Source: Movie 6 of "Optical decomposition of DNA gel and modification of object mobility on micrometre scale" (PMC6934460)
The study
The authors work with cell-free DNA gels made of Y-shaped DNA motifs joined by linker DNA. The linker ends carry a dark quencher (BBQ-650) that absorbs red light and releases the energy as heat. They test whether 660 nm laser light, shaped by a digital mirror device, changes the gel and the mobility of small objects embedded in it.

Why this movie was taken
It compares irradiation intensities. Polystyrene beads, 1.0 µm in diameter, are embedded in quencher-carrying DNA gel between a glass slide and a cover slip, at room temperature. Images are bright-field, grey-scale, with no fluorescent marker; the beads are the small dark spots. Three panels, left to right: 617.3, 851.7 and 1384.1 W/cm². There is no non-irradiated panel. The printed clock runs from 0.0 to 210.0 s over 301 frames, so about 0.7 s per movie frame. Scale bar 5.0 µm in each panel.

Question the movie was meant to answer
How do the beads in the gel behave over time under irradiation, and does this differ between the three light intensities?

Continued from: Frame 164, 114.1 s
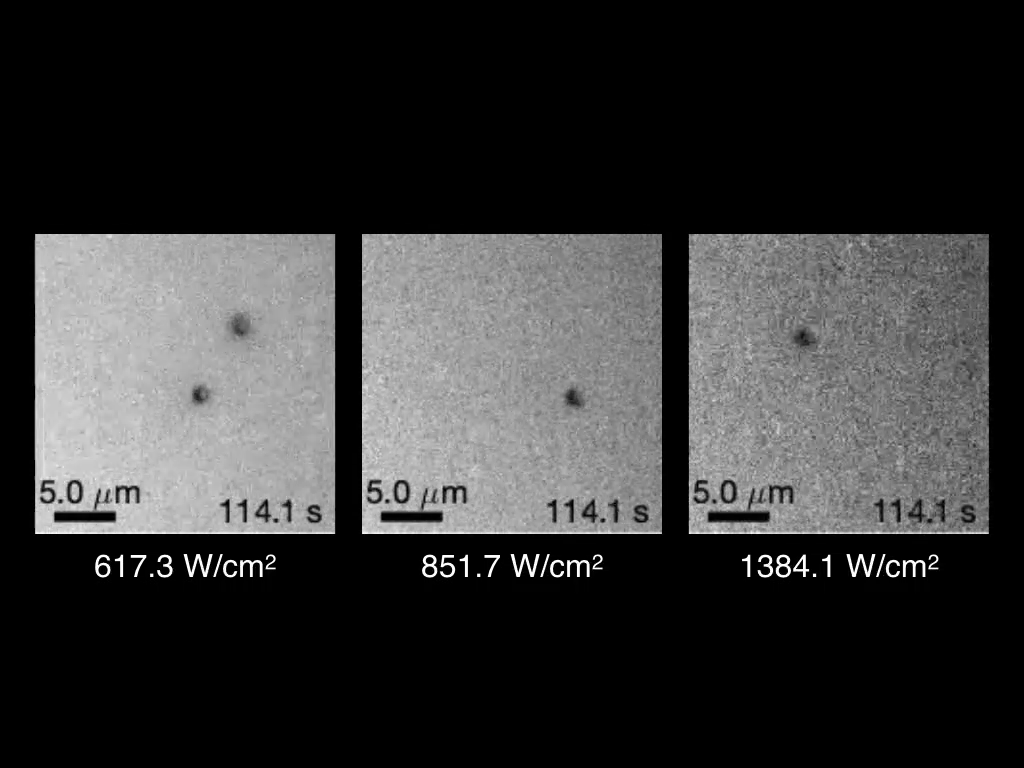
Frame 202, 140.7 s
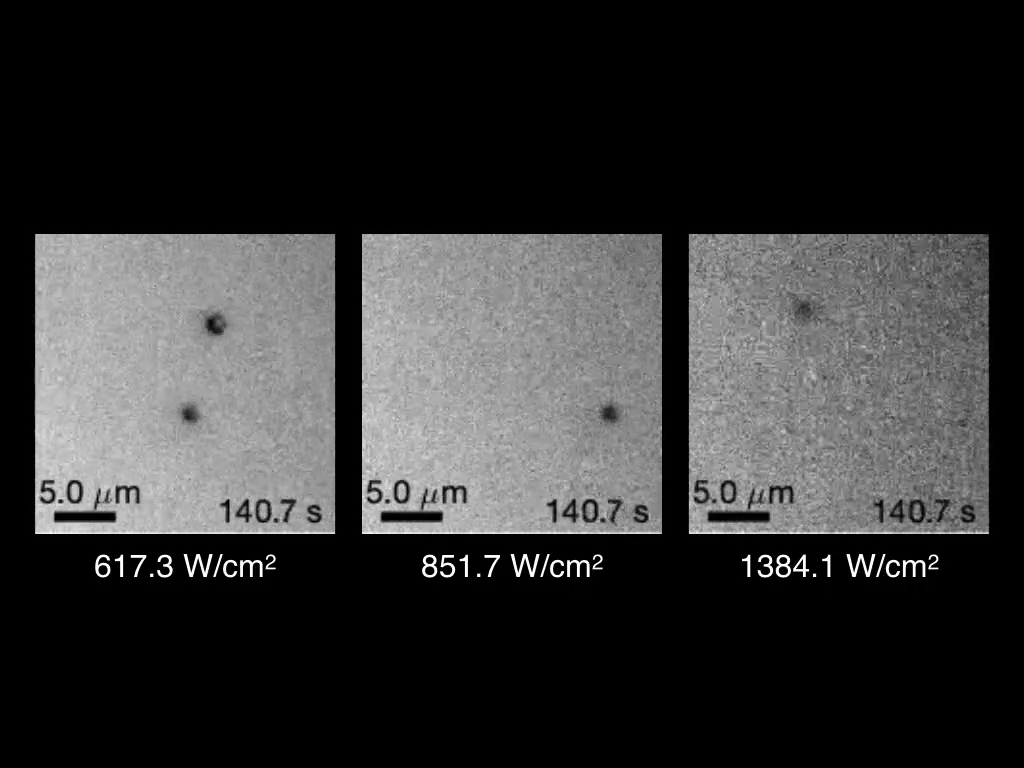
At 617.3 W/cm² the DNA network has also loosened enough for its beads to wander. Their step-to-step scatter grows several-fold from about 118 s, their sideways motion reverses around 124 s, and their spacing goes from 6.5 to about 7.1, 6.9, 8.0 and then 7.6 µm. Stage drift cannot change spacing, and this rebound makes the inward flow I suggested at 114.1 s unlikely; independent diffusion fits better. The relative steps imply mobility perhaps ten times below that in water, although in the last 4 s both beads shift more than 1 µm the same way, probably partly through flow or drift.

At 1384.1 W/cm² the bead still takes irregular steps, fading and partly recovering as if wandering in depth, with mobility again roughly ten times below water. The 851.7 W/cm² bead moves another 3.2 µm onward, a little unevenly, but its scatter about that path still suggests mobility some fifty times or more below water. Intensity therefore seems to affect how soon the beads begin to wander at 617.3 and 1384.1 W/cm², after which they look similar; the gel at 851.7 W/cm² does not fit that order, with few beads to judge by.

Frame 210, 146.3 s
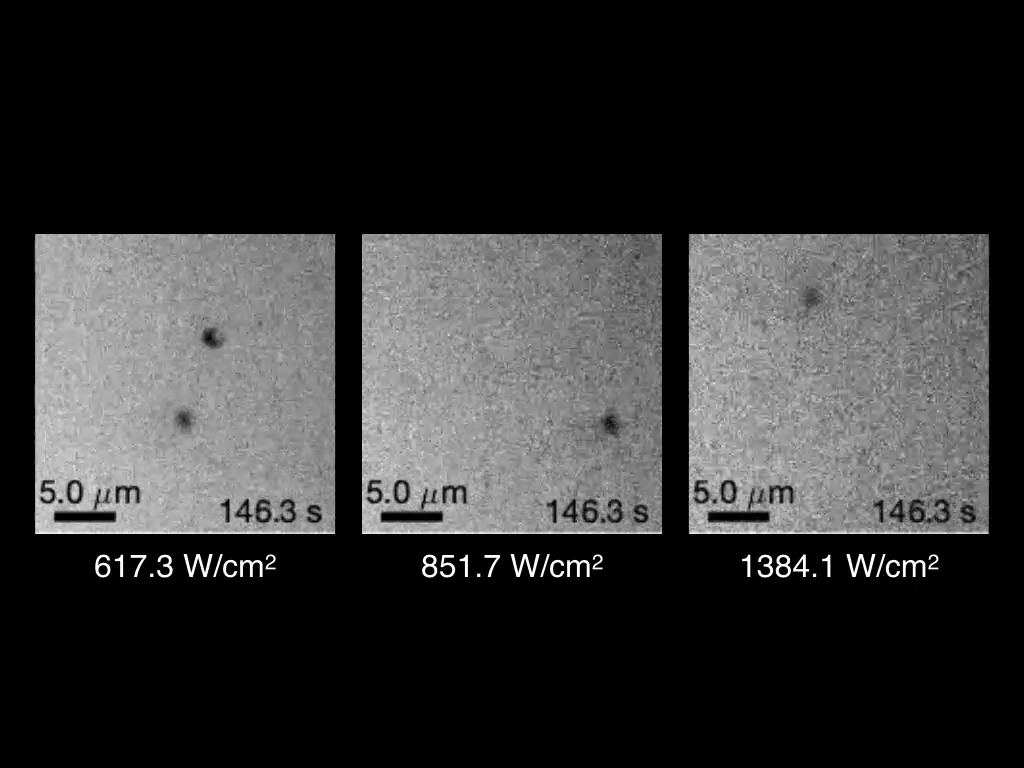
At 617.3 and 1384.1 W/cm², the DNA network still lets its beads wander, so junctions probably keep opening faster than they can rebuild a lasting cage. At 617.3 W/cm² the upper bead moves about 0.6–0.8 µm away from its neighbour by 143.5 s, then turns back, ending about 1.2 µm from its start. The pair's spacing swells from about 7.5 to 8.3 µm, then falls to about 7 µm. This second reversal, independent of stage drift, supports diffusion. The 1384.1 W/cm² bead also reverses twice, netting about 1.3 µm, and fades again at the end, perhaps moving in depth.

The 851.7 W/cm² bead stops its long sideways advance and moves about 0.9 µm almost at right angles to it, in small same-direction steps. Perfectly steady drift therefore no longer describes its motion; a change in local flow, or slow diffusion, could explain it. All net shifts are well below a free bead's typical 3 µm, and mobility still does not rank by intensity.

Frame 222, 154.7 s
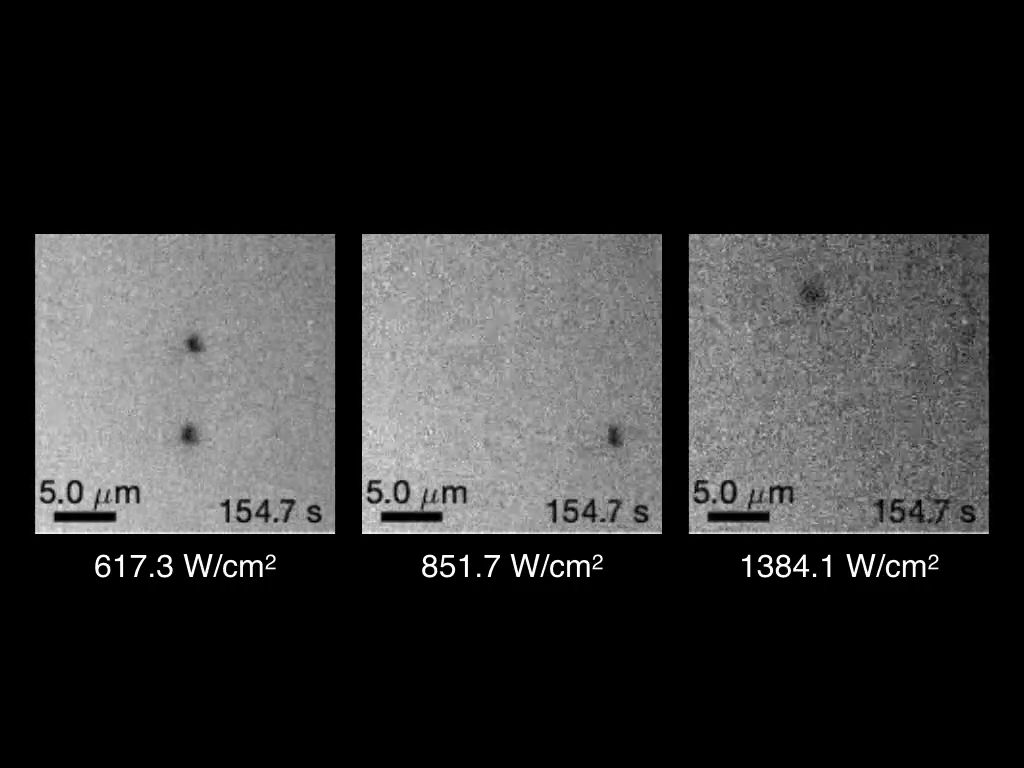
At 617.3 W/cm², the DNA network now resists its beads less than before, so its junctions probably turn over faster. The beads move independently: the upper one goes about 1.5 µm at once and another 1.2 µm partly back near 153 s, while their spacing goes from about 7.0 up to 8.1, down to 6.4, then back to 7.4 µm. These relative steps suggest mobility only four or five times below that in water, from a short track.

The 1384.1 W/cm² bead swings sideways by about 1–1.4 µm and back more than once, ending only 0.3 µm away, so its small net shift hides active wandering, with mobility about five times below water. It stays faint and blurred, probably still out of focus. The 851.7 W/cm² bead creeps about 1.1 µm in small steps mostly one way, with little scatter, so weak flow fits best, though slow diffusion in a stiffer network remains possible.

The weakest and the strongest light therefore leave their beads about equally mobile here, and the middle intensity the least. Local differences in network structure or bead depth may outweigh intensity.

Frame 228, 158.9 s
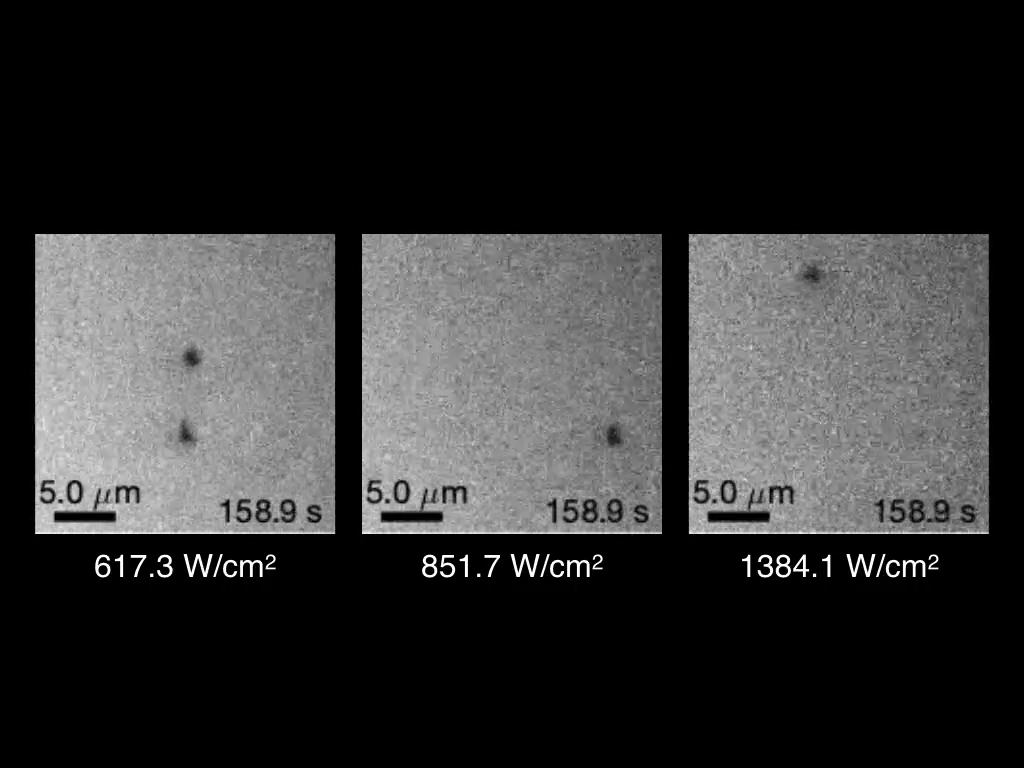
The DNA network still lets beads move at 617.3 and 1384.1 W/cm², but nearly holds its bead at 851.7 W/cm². At 617.3 W/cm² the upper bead moves about 1.1 µm toward its neighbour, mainly after 156 s, while the lower ends within about 0.3 µm of its start. Their spacing falls from about 7.4 to 6.3 µm, so junctions probably still open and re-pair locally. These relative steps suggest mobility roughly ten times below water, but six of them are too few to show that the network has stiffened since 154.7 s.

The 1384.1 W/cm² bead moves about 0.7 µm in its first step, then more slowly to a net 1.6 µm in one direction. It darkens and sharpens at the end, consistent with wandering back toward focus. The 851.7 W/cm² bead wavers by about 0.3 µm at most. Its earlier creep has paused, which argues against steady flow; a stiffer network or a chance lull could explain it.

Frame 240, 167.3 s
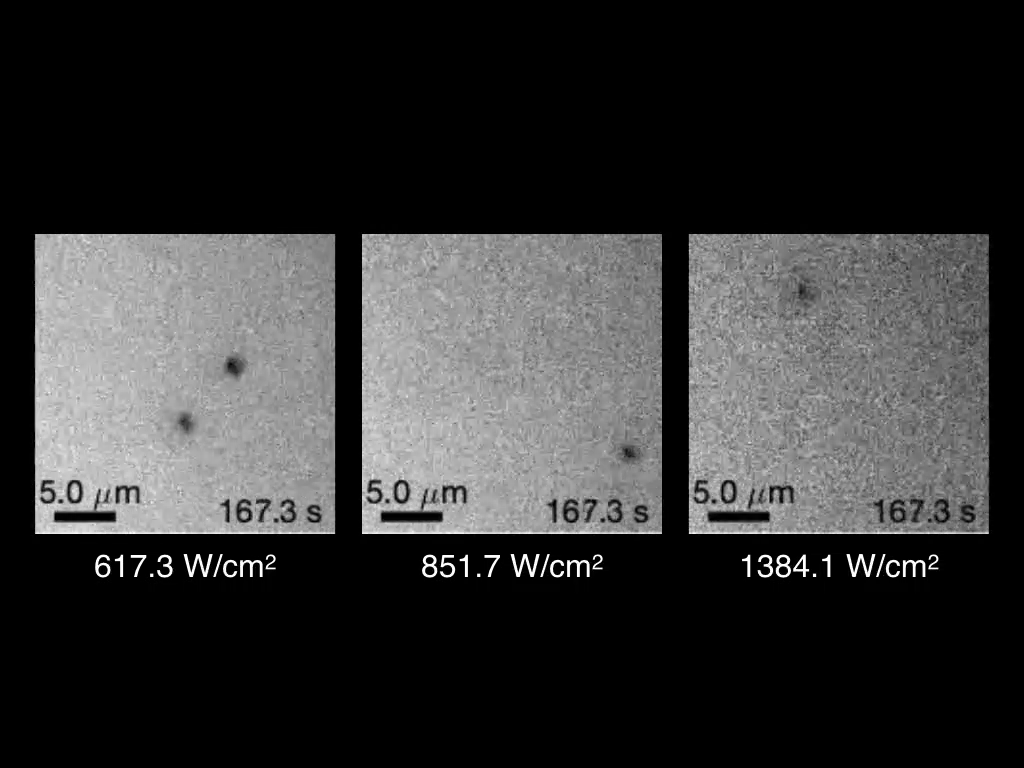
At all three intensities the DNA network now gives way, so junctions probably keep opening and re-pairing around every bead. At 617.3 W/cm² the lower bead first moves about 1.2 µm, mainly toward its neighbour, bringing their spacing from 6.3 to about 5.0 µm at 161.0 s, then part of the way back. The upper bead travels about 3.5 µm, mostly one way and mainly after 163 s, close to the 4 µm typical of a free bead in water, and the spacing reopens to about 6.1 µm. The lower ends only about 1 µm away, so stage drift cannot explain the run; local flow or a chance run of diffusion could. Their relative steps suggest mobility roughly five to seven times below water.

The 851.7 W/cm² bead stays put until about 162 s, then moves 1.9 µm in small, same-direction steps. The hold I noted at 158.9 s was therefore only temporary, not lasting stiffening, although this stop-and-go motion still fits either slow diffusion or uneven flow. At 1384.1 W/cm² the bead reverses, moves about 2.4 µm in under 3 s, then lingers and blurs, probably leaving focus again. Mobility still does not rank by intensity.

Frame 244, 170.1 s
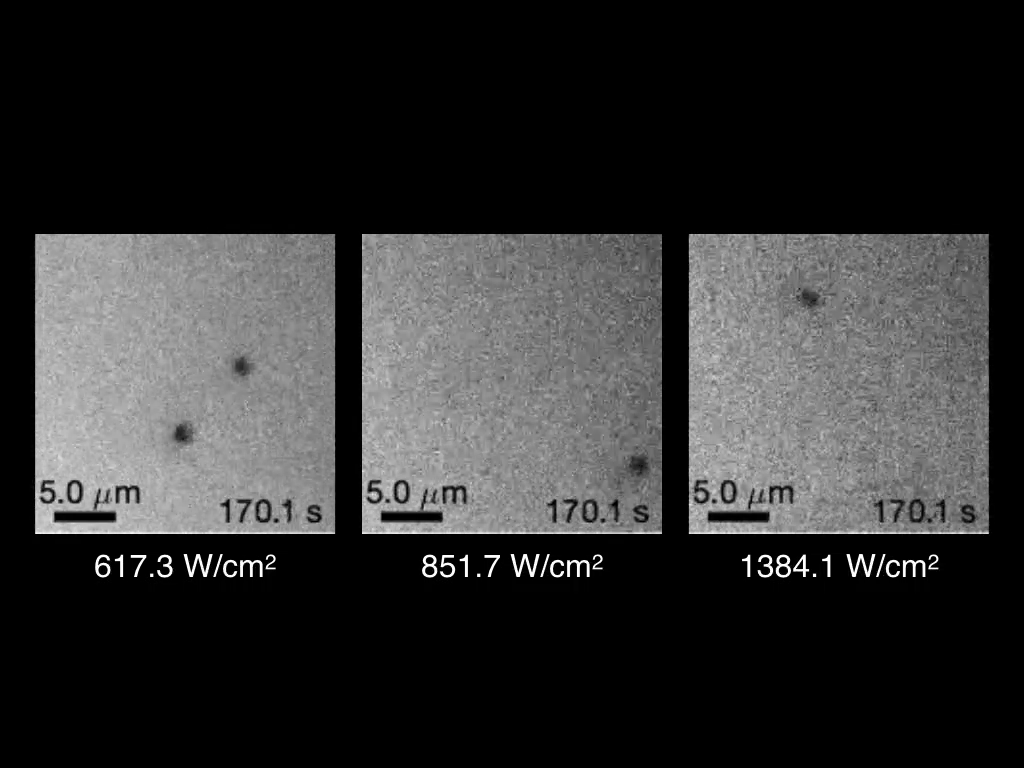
At all three intensities the DNA network still lets its beads move, so its junctions probably keep opening and re-pairing. At 617.3 W/cm² the beads separate: the upper moves about 0.6 µm sideways and the lower about 0.9 µm mainly away from it, widening their spacing from about 6.1 to 7.2 µm. Stage drift cannot do that. The upper bead's earlier 3.5 µm run also loses its pace, which favours diffusion or a brief local flow over sustained flow.

At 851.7 W/cm² the bead travels about 1.2 µm diagonally in small same-direction steps, at roughly its recent pace and about half a free bead's typical 2.2 µm. Flow, drift or slow diffusion remain possible, and it may soon leave view. The 1384.1 W/cm² bead steps about 1 µm sideways, partly returns, and nets only 0.6 µm; it darkens, consistent with wandering back toward focus. Four steps cannot refine the mobility estimates, and displacement still does not rank by intensity.

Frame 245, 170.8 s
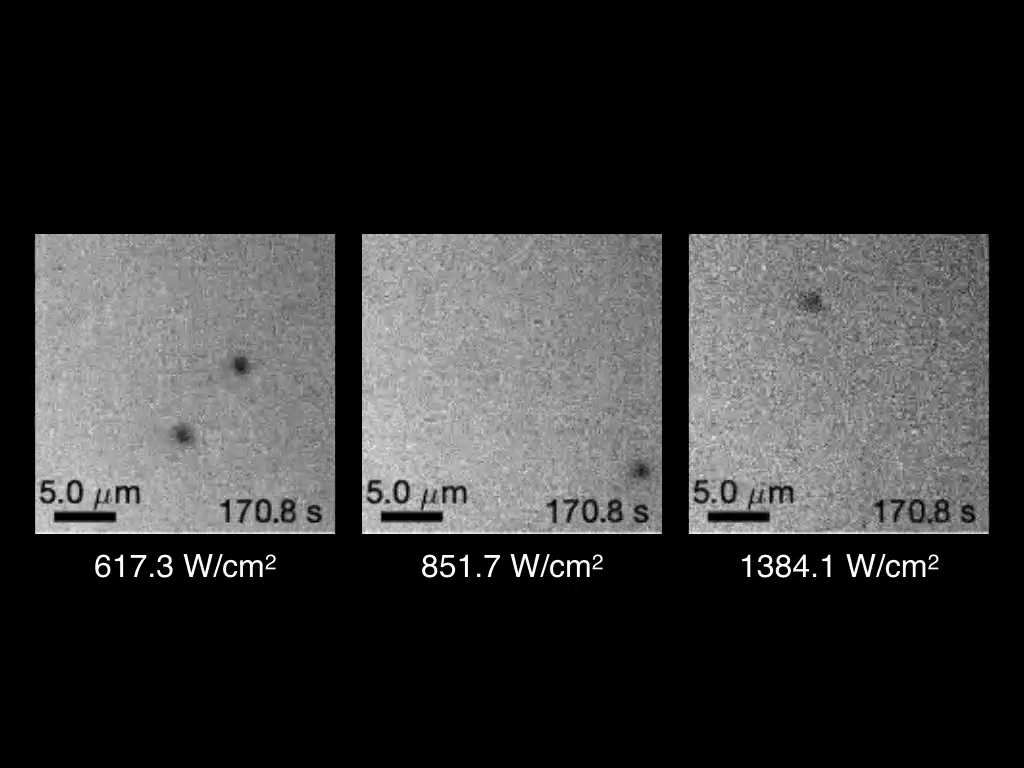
The DNA network still yields around the bead at 851.7 W/cm², which steps about 0.5 µm further along its recent diagonal path, roughly half the 1.1 µm typical of a free bead in water over 0.7 s. The repeated direction leans slightly toward local flow or drift, but one more step cannot exclude slow diffusion through junctions that open and re-pair.

At 617.3 W/cm² both beads stay within about 0.2 µm of their previous positions, near the centring limit, so their separation pauses. A lull this short is expected of diffusion and does not show that the network has re-formed a cage. At 1384.1 W/cm² the bead moves about 0.3–0.4 µm and turns paler and more diffuse, probably because it has wandered in depth again; its return toward focus at 170.1 s was therefore brief. Single steps this small do not change the mobility estimates or reveal an order by intensity.

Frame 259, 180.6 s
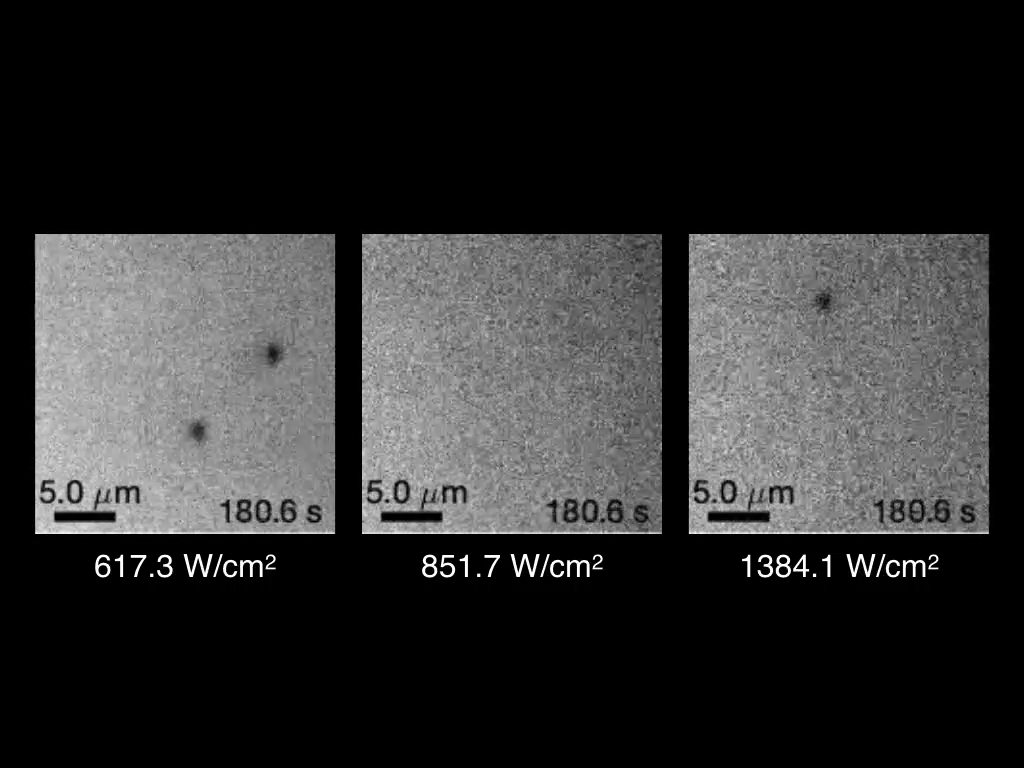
At 851.7 W/cm², the DNA network lets its bead travel about 4.4 µm in 8.4 s, almost straight to the edge of view. At 179.9 s the border cuts the bead in half, and at 180.6 s it has left. Its speed, about 0.5 µm/s, is several times that of its earlier creep. The distance is close to a free bead's typical wander in water, but steps in one direction, with only about 0.3 µm of sideways wavering each, fit flow or drift carrying a slowly diffusing bead better. Softened gel could flow this way, though stage movement remains possible, and no bead is left here to test either.

At 617.3 W/cm² both beads shift the same way sideways by more than 1 µm, but they also close from about 7.4 to 6.3 µm, then separate to 8.9 µm. This independent reversal supports diffusion through junctions that open and re-pair, with mobility perhaps five times below water. At 1384.1 W/cm² the bead moves about 1–1.5 µm sideways, back and out again, netting 1 µm while fading and darkening. Its mobility is roughly three or four times below water, from a short track, so any ranking by intensity remains uncertain.

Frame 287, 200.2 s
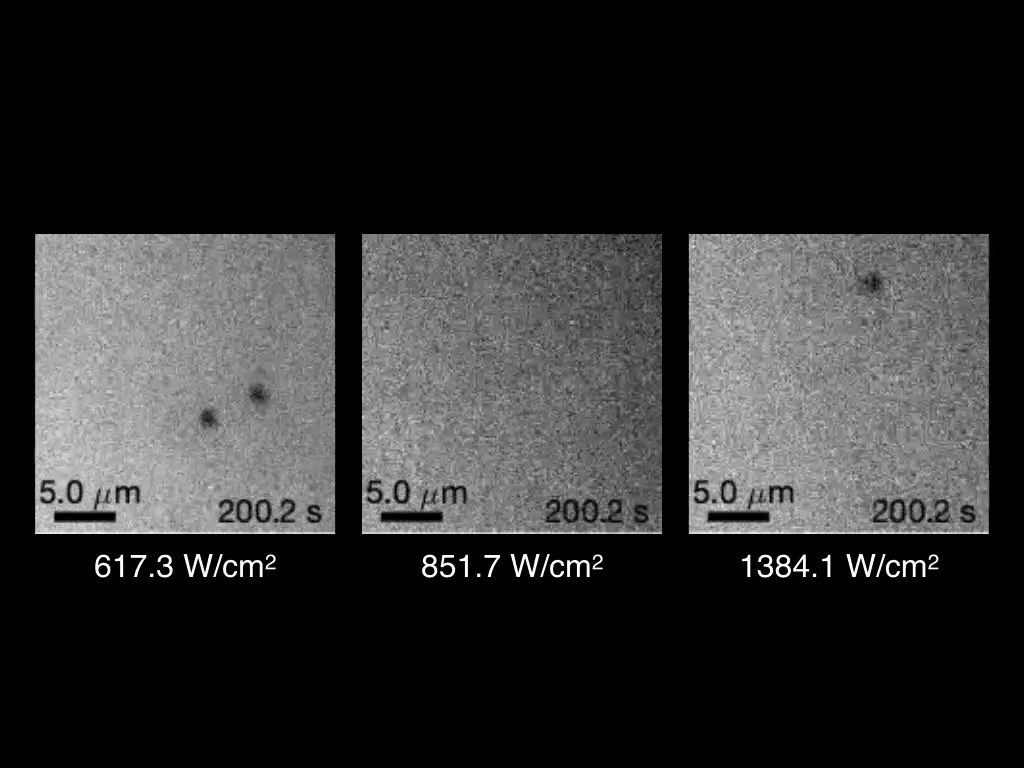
At 617.3 and 1384.1 W/cm², the DNA network now restrains its beads only modestly, so junctions probably open and re-pair fast enough for it to act as a viscous liquid. At 617.3 W/cm² the spacing first widens from about 8.9 to 9.3 µm, falls to about 5.4 µm by 192 s, hovers there for some 6 s with a brief rise to 6.1 µm, then drops to about 4.5 µm. The upper bead moves 3.6 µm and the lower 1.4 µm in roughly opposite directions, which stage drift cannot do. Such stop-and-go closing, with the upper bead's sideways motion reversing near 190 s, fits diffusion better than steady inward flow. Direct attraction across such gaps remains unlikely.

At 1384.1 W/cm² the bead lingers from about 184 to 194 s, then moves about 3.3 µm in 6 s, netting 4.2 µm against about 6 µm for a free bead. It fades, then darkens again, probably wandering in depth.

Both intensities suggest mobility about five times below water; drag near the glass could contribute. No bead re-enters at 851.7 W/cm², so that gel can no longer be judged.

